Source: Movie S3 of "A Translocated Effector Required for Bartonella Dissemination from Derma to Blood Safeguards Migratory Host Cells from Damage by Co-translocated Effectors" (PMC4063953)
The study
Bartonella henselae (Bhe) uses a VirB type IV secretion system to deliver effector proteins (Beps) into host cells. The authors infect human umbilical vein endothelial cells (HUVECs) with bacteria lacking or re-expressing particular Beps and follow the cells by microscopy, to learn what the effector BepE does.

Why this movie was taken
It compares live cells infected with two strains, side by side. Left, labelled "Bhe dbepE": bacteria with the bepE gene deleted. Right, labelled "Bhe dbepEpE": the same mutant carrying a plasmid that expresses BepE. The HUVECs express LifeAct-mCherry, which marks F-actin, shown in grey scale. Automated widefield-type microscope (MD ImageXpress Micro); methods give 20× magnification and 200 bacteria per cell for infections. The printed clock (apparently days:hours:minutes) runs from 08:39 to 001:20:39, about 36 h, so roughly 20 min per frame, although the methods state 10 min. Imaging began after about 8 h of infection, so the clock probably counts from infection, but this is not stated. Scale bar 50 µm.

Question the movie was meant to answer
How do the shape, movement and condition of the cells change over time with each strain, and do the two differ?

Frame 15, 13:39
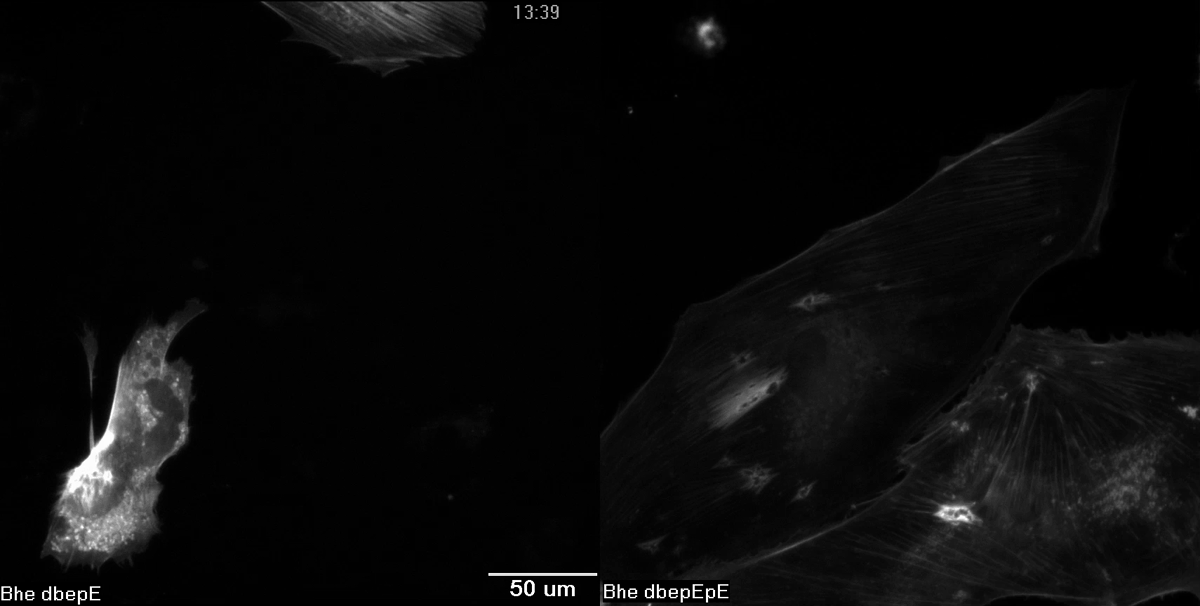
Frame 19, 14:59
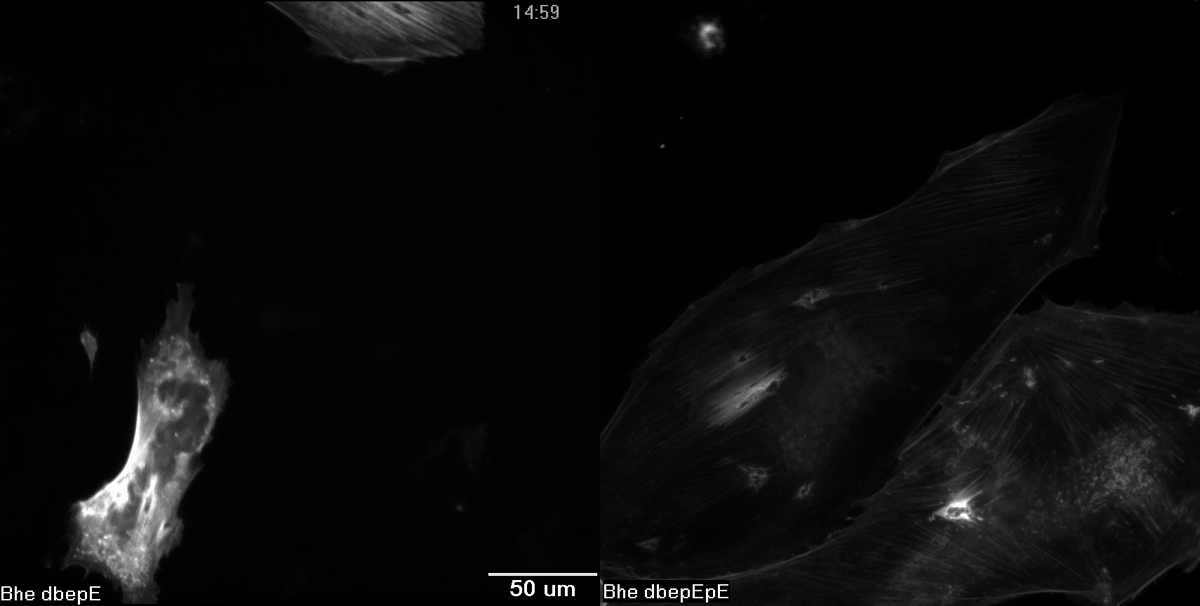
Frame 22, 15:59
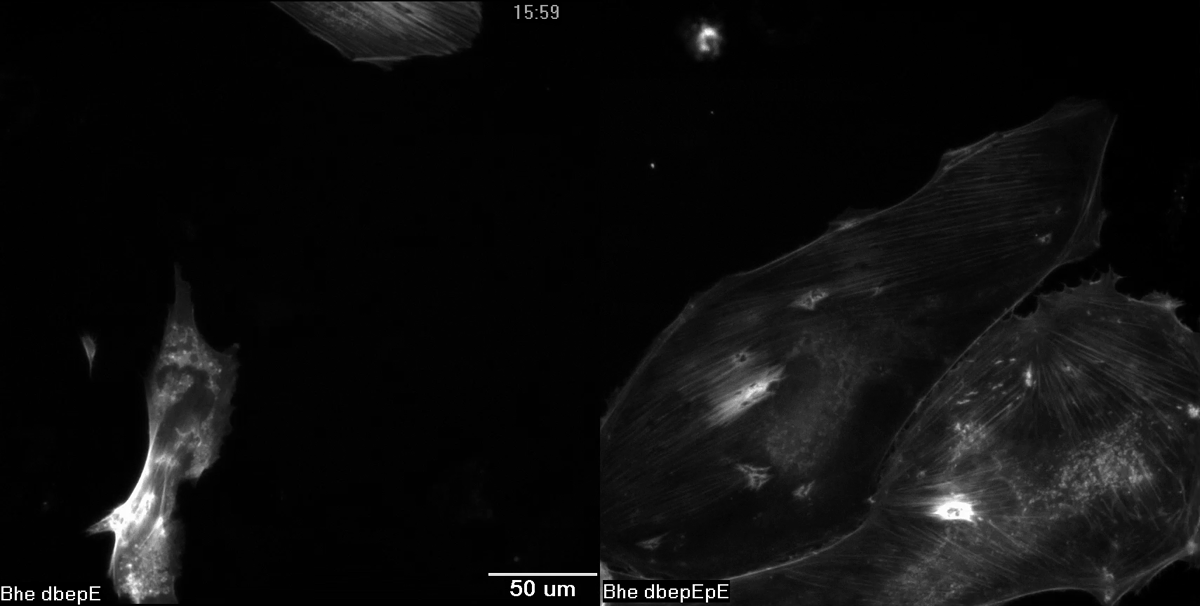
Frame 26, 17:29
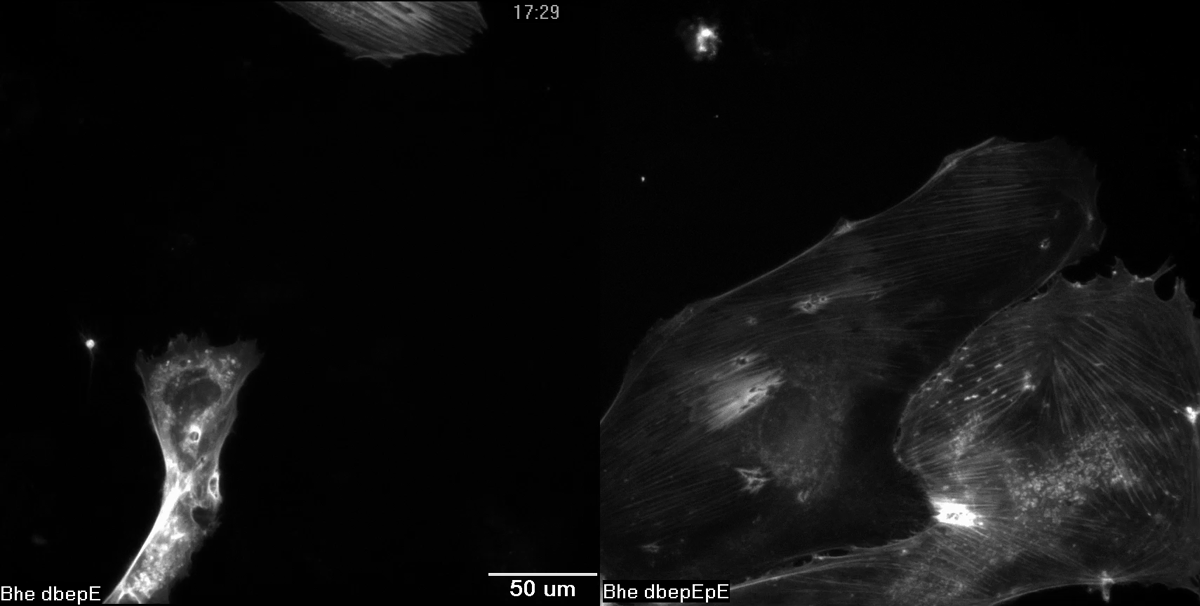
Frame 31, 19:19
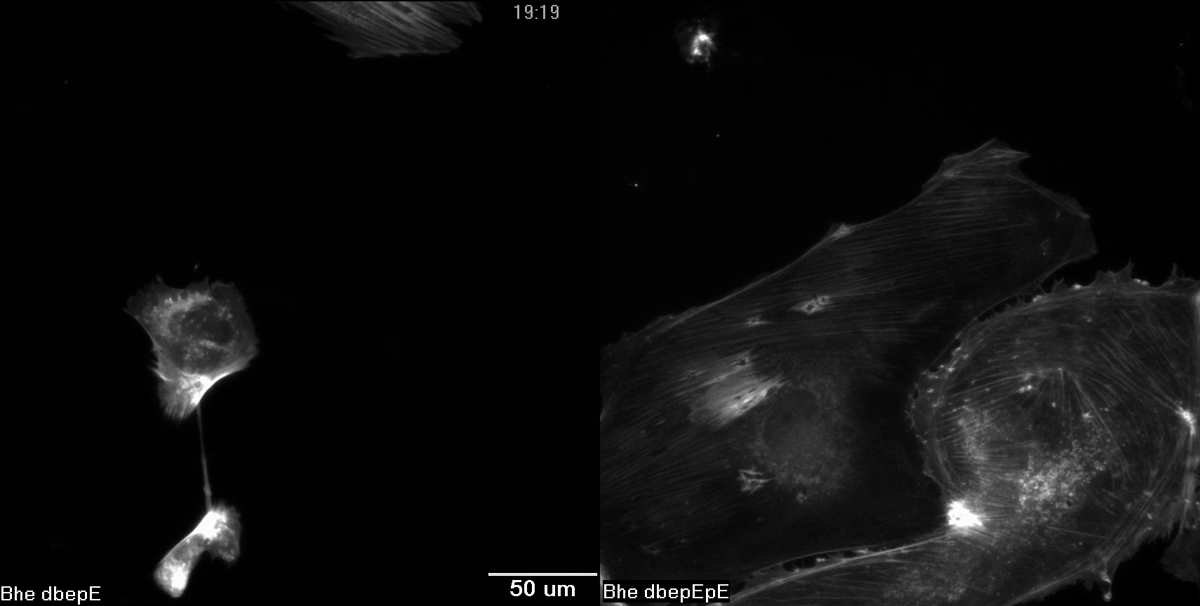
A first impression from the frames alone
The cell cuts itself into pieces while it still crawls and repolarises. Seen: anchored parts draw into threads and part at about 14:19, 20:39, 23:59, 02:19, 03:59 and 06:39, and the nuclear part respreads and moves on after most losses. A second cell's protrusion and the late fibre-rich cell's arm also sever. Established: shedding small rear remnants is normal in migrating cells. Inference: the size and repetition of the losses suggest that the remaining effectors uncouple contraction from adhesion release. Motility itself seems spared, which argues against simple toxicity.

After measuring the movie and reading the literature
Infected cell tears off pieces while crawling
A blood-vessel cell infected with Bartonella lacking the protein BepE crawls on without freeing its back end and tears off six pieces of itself before rounding up, a behaviour the source paper already reports.

First, what could not be tested. The movie has one field per strain and no adhesion marker, so neither the cause of the tearing nor failure of adhesion release in this cell can be read from it. Those parts rest on the authors' counts and on later papers.

What is seen is clear. In one followed HUVEC infected with ΔbepE, 6 of 6 losses named by the reader are real: an attached extension thins to a thread and parts while the nuclear part moves away. Two are large: about 25% of the visible area at frames 31-35 and about 12% at frames 51-52. The other four are small enough to pass for ordinary tail remnants. A second cell's piece and the arm of a fibre-rich cell also sever.

Three measurements narrow the reader's account. Respreading follows 3 of 5 scorable losses and is modest; my first figure of +35% was mostly a brightness effect, and a threshold tied to the cell's own intensity gives +6% over the size before the thread broke. Movement continues at about 22-25 µm/h, but without a matched control speed, and after the sixth loss the nuclear part shrinks and rounds up at frames 68-69. And the field with BepE sheds one piece as well, while an uninfected cell in Movie S2 draws out a tail. The difference is one of degree.

The best explanation, about 0.9, is failed rear release driven by BepC when BepE is absent. In the paper, fragmentation needs the secretion system, its effectors and BepC, and BepE or its BID domains suppress it. Later work shows BepC activating GEF-H1, RhoA and ROCK, stabilising focal adhesions and impeding rear detachment. General toxicity fits worse, because the losses come about 16-17 h before rounding begins to end them.

None of this is new. The paper says such cells move forward apparently normally, fail to retract the rear, break at a thin connection and get smaller with each fragmentation. Fig 1A shows it for ΔbepDEF and Movie S1 repeats it. Only per-event sizes from one cell are added.

One loose end has low weight. Three of five rounded bodies lose 84-91% of their label in one frame step while their neighbours do not dim. Lysis would differ from a 2021 statement, but two bodies do not show it and a focus change or detachment is not excluded. A membrane-integrity dye would decide.

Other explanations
(a) Ordinary tail shedding in sparse HUVECs: about 0.05 for the whole series, though it could account for 4 of the 6 losses. For: small pieces 1, 3, 5, 6; one piece in the BepE field; an uninfected tail in S2. Against: losses of about 25% and 12%, and uninfected counts near zero in Figs 1C, 2A, 4B.
(b) General toxicity or apoptosis as primary cause: about 0.04. For: rounding at frames 68-69, label loss at 82-83, shrinkage without visible severing at 57-60. Against: six losses over about 16-17 h come first, with movement throughout.
(c) LifeAct overexpression or phototoxicity: about 0.01 as the main cause. For: the followed cell is small and bright. Against: the paper counts fixed, phalloidin-stained cells.
(d) Image artefact: under 0.01.

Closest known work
Nearest: PMC4063953 (source, opened): same phenomenon, strain and movie. What is left as new: only the per-event sizes, from 1 cell.
PMC7842960 (opened, passages): BepC delivered alone causes stress fibres and HUVEC fragmentation, with GEF-H1 binding; Rho/ROCK inhibitors block the stress fibres. It states that fragments show no blebbing or lysis.
PMC7842913 (opened, passages): B. quintana BepC, ectopic in HeLa, activates GEF-H1/RhoA/ROCK, stabilises focal adhesions and impedes rear detachment; Y27632 reduces fragmentation. Same mechanism as the reader's inference, different species and delivery.
PMC11473597 (not opened, listing only): migrasomes, microscale remnants on retraction fibres.

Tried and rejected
Duplicate or spliced frames: none. Loss measured by intensity: rejected, shed pieces saturate. Fixed-threshold respreading of +35%: withdrawn, mostly a brightness effect; relative thresholds give +6% over frame 34. Respreading after every loss: rejected, 3 of 5. No severing with BepE: rejected; an arm of the dim left cell stays linked by a thread at frames 74-82, recoils at 83 and leaves a rounded body; the complemented count is low but not zero (Fig 2C). All rounded bodies lose label abruptly: rejected, 3 of 5. Comparison of rates between the two fields: not attempted, one field each with different cell size, brightness and contact.

